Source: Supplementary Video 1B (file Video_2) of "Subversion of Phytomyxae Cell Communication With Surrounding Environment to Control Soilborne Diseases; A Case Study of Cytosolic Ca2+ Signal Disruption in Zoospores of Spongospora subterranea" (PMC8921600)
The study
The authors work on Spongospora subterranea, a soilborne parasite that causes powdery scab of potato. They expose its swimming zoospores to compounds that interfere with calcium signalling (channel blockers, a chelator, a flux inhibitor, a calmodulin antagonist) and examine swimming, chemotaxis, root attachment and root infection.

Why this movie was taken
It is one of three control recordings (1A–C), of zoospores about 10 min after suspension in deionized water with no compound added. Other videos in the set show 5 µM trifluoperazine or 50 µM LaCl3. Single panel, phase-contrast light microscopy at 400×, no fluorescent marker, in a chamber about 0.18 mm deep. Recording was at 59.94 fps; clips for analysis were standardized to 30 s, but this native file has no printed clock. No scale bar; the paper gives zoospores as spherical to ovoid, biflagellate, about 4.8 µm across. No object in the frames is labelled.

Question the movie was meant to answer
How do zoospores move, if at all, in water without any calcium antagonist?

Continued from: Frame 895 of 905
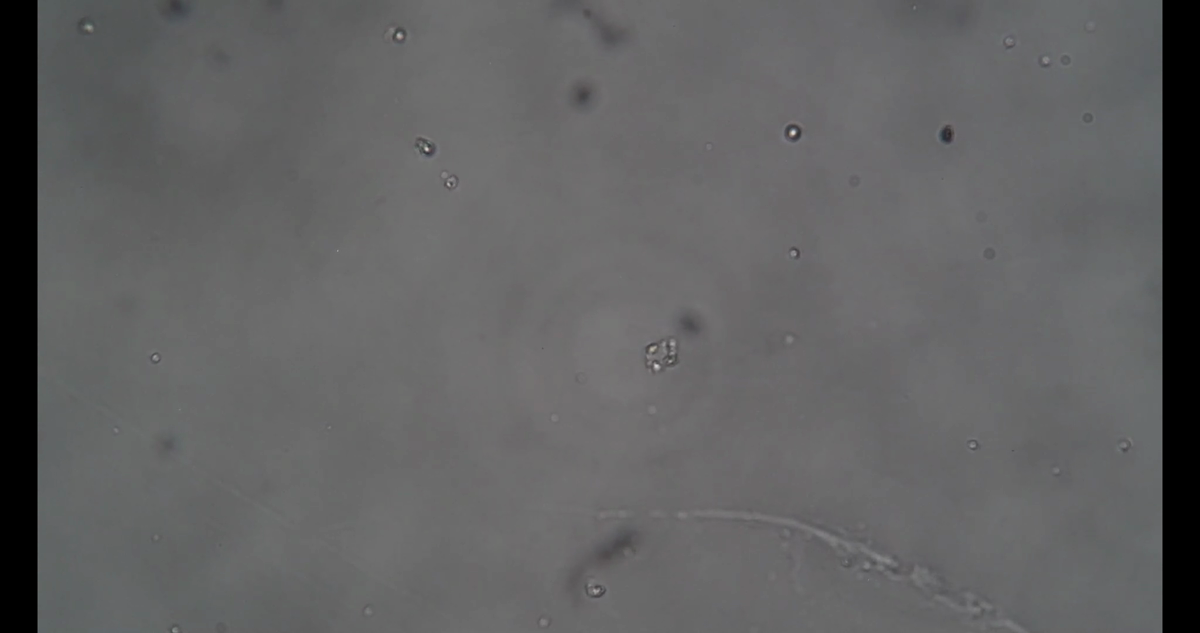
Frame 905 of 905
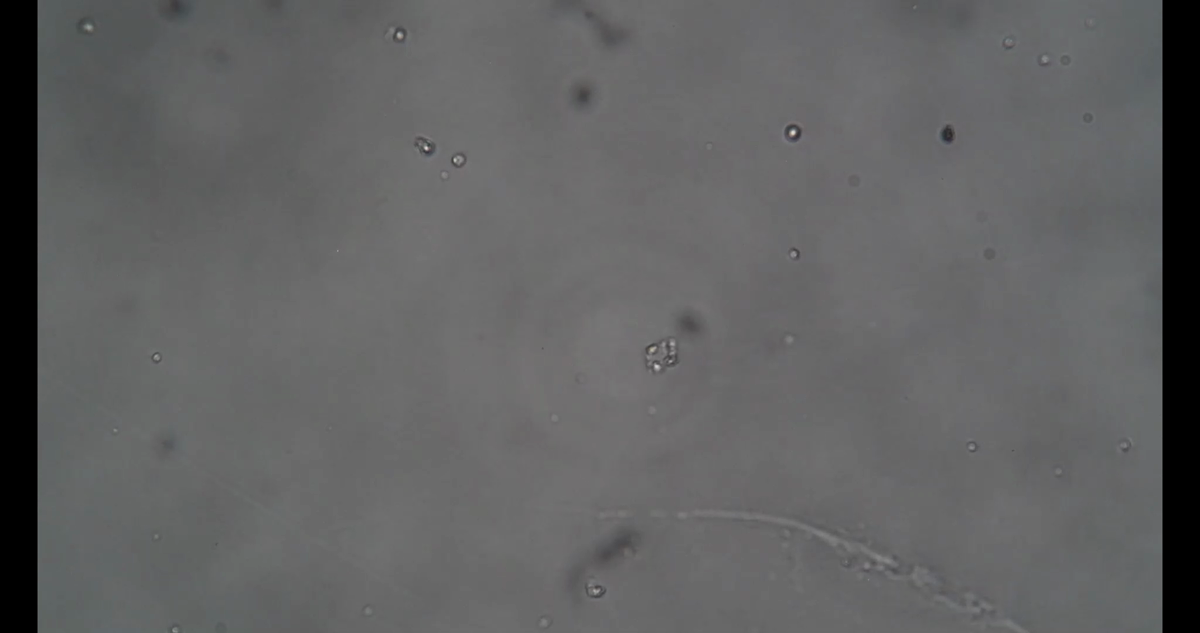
The zoospore breaks out of its creep beside the tiny body, then all but stops again as the recording ends. In the first five frames it moves about one and a half cell diameters, mostly up and slightly right, or roughly 80–90 µm/s at 59.94 fps, so its flagella can still deliver near-normal thrust. It then shifts hardly at all over the last five frames, although repeated video frames could exaggerate this pause.

The heading continues the earlier left-then-up turn, fitting the clockwise bias. The cell passes the stationary body and becomes crisp and round, so it was neither firmly stuck nor exhausted. It stops about one and a half diameters away, which a flexible snagged flagellum could explain, but so could an interrupted beat.

With no confirmed second swimmer, this probable control shows one zoospore circling with recoverable stalls for about 15 seconds. It cannot establish how the population swims or what calcium contributes.

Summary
A *Spongospora* zoospore swims with two flagella, and unequal thrust from them would curve its path. Calcium tunes that asymmetry in other flagellates [PMC4415241]; neither flagella nor calcium is visible here. Times assume 59.94 fps (15.1 s in total). At half that rate the file would last 30.2 s, matching the standardized clips, as would the sister files of 900–908 frames. Half-rate is therefore quite likely, and speeds would then halve and times double. The frames are also unevenly timed, so two-frame speeds are rough.

One zoospore swims throughout, always clockwise. From 0 to about 5.8 s it makes loops about five cell diameters wide, one per 50–60 frames, at roughly 80 µm/s, with one brief slowdown near 3.3 s as its contrast flips. It creeps between a lobed and a tiny body near 6 s, and slows twice more there around 7–7.4 s. From 8.7 to 9.9 s it is held against the lobed body, which swings with it. From 10.9 s it creeps nearby for about 0.7 s, then turns the lobed body again in passing. Each time it recovers. After another circuit it creeps near the tiny body from about 14.4 s, darts briefly, and almost stops at the end. The other small bodies jiggle or creep, so flow does not explain the looping.

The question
Partly answered. A zoospore can swim in water without an added antagonist: it makes sustained loops with little net progress, interrupted by recoverable stalls. Frames 1–343 show smooth, directed turning; frames 351–371, 523–591, 651–709 and 862–905 show slowing, contact and recovery.

This movie has only one confirmed swimmer, so it cannot give the proportion of motile cells. The looping is not peculiar to this cell: the two sister recordings filed as controls each show one zoospore circling in similar loops, one clockwise and one counter-clockwise. Two recordings filed as treated instead show a cell jittering within about a diameter. That supports the control identity without proving it. The legend calls control motion helical; here the flat loops and repeated focus changes could be a helix flattened near the glass. With so few cells and no calcium signal, calcium's role remains unproven.

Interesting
1. Free loops keep a turn of about 50–66 frames, and a sister cell circles the opposite way. A nearby surface may impose the curve, since cells at the top and bottom glass would appear to turn oppositely; bacteria circle near surfaces in either sense depending on the surface [PMC4438609]. High confidence in the pattern, low in the cause. High-speed flagellar imaging at several measured heights above the glass would test this.

2. Its loop centre shifts about six cell diameters, ending around the lobed body. This could be chance, hydrodynamic trapping or attraction to released material. High confidence in the shift, low in attraction. Tracking many cells around inert beads and isolated sporosorus fragments would separate these.

3. Stalls recur near stationary bodies and end without lasting attachment, and twice the lobed body turns with the zoospore. Contact is therefore mechanical, yet at least one overlapping pass causes no stall. A flagellum may stick briefly, or contact may alter its beat, perhaps as a first step in surface sensing. High confidence that stalls are real, low in mechanism. Flagellar imaging with a calcium reporter, if cells can be loaded, during contact with clean and root-coated beads would test this.

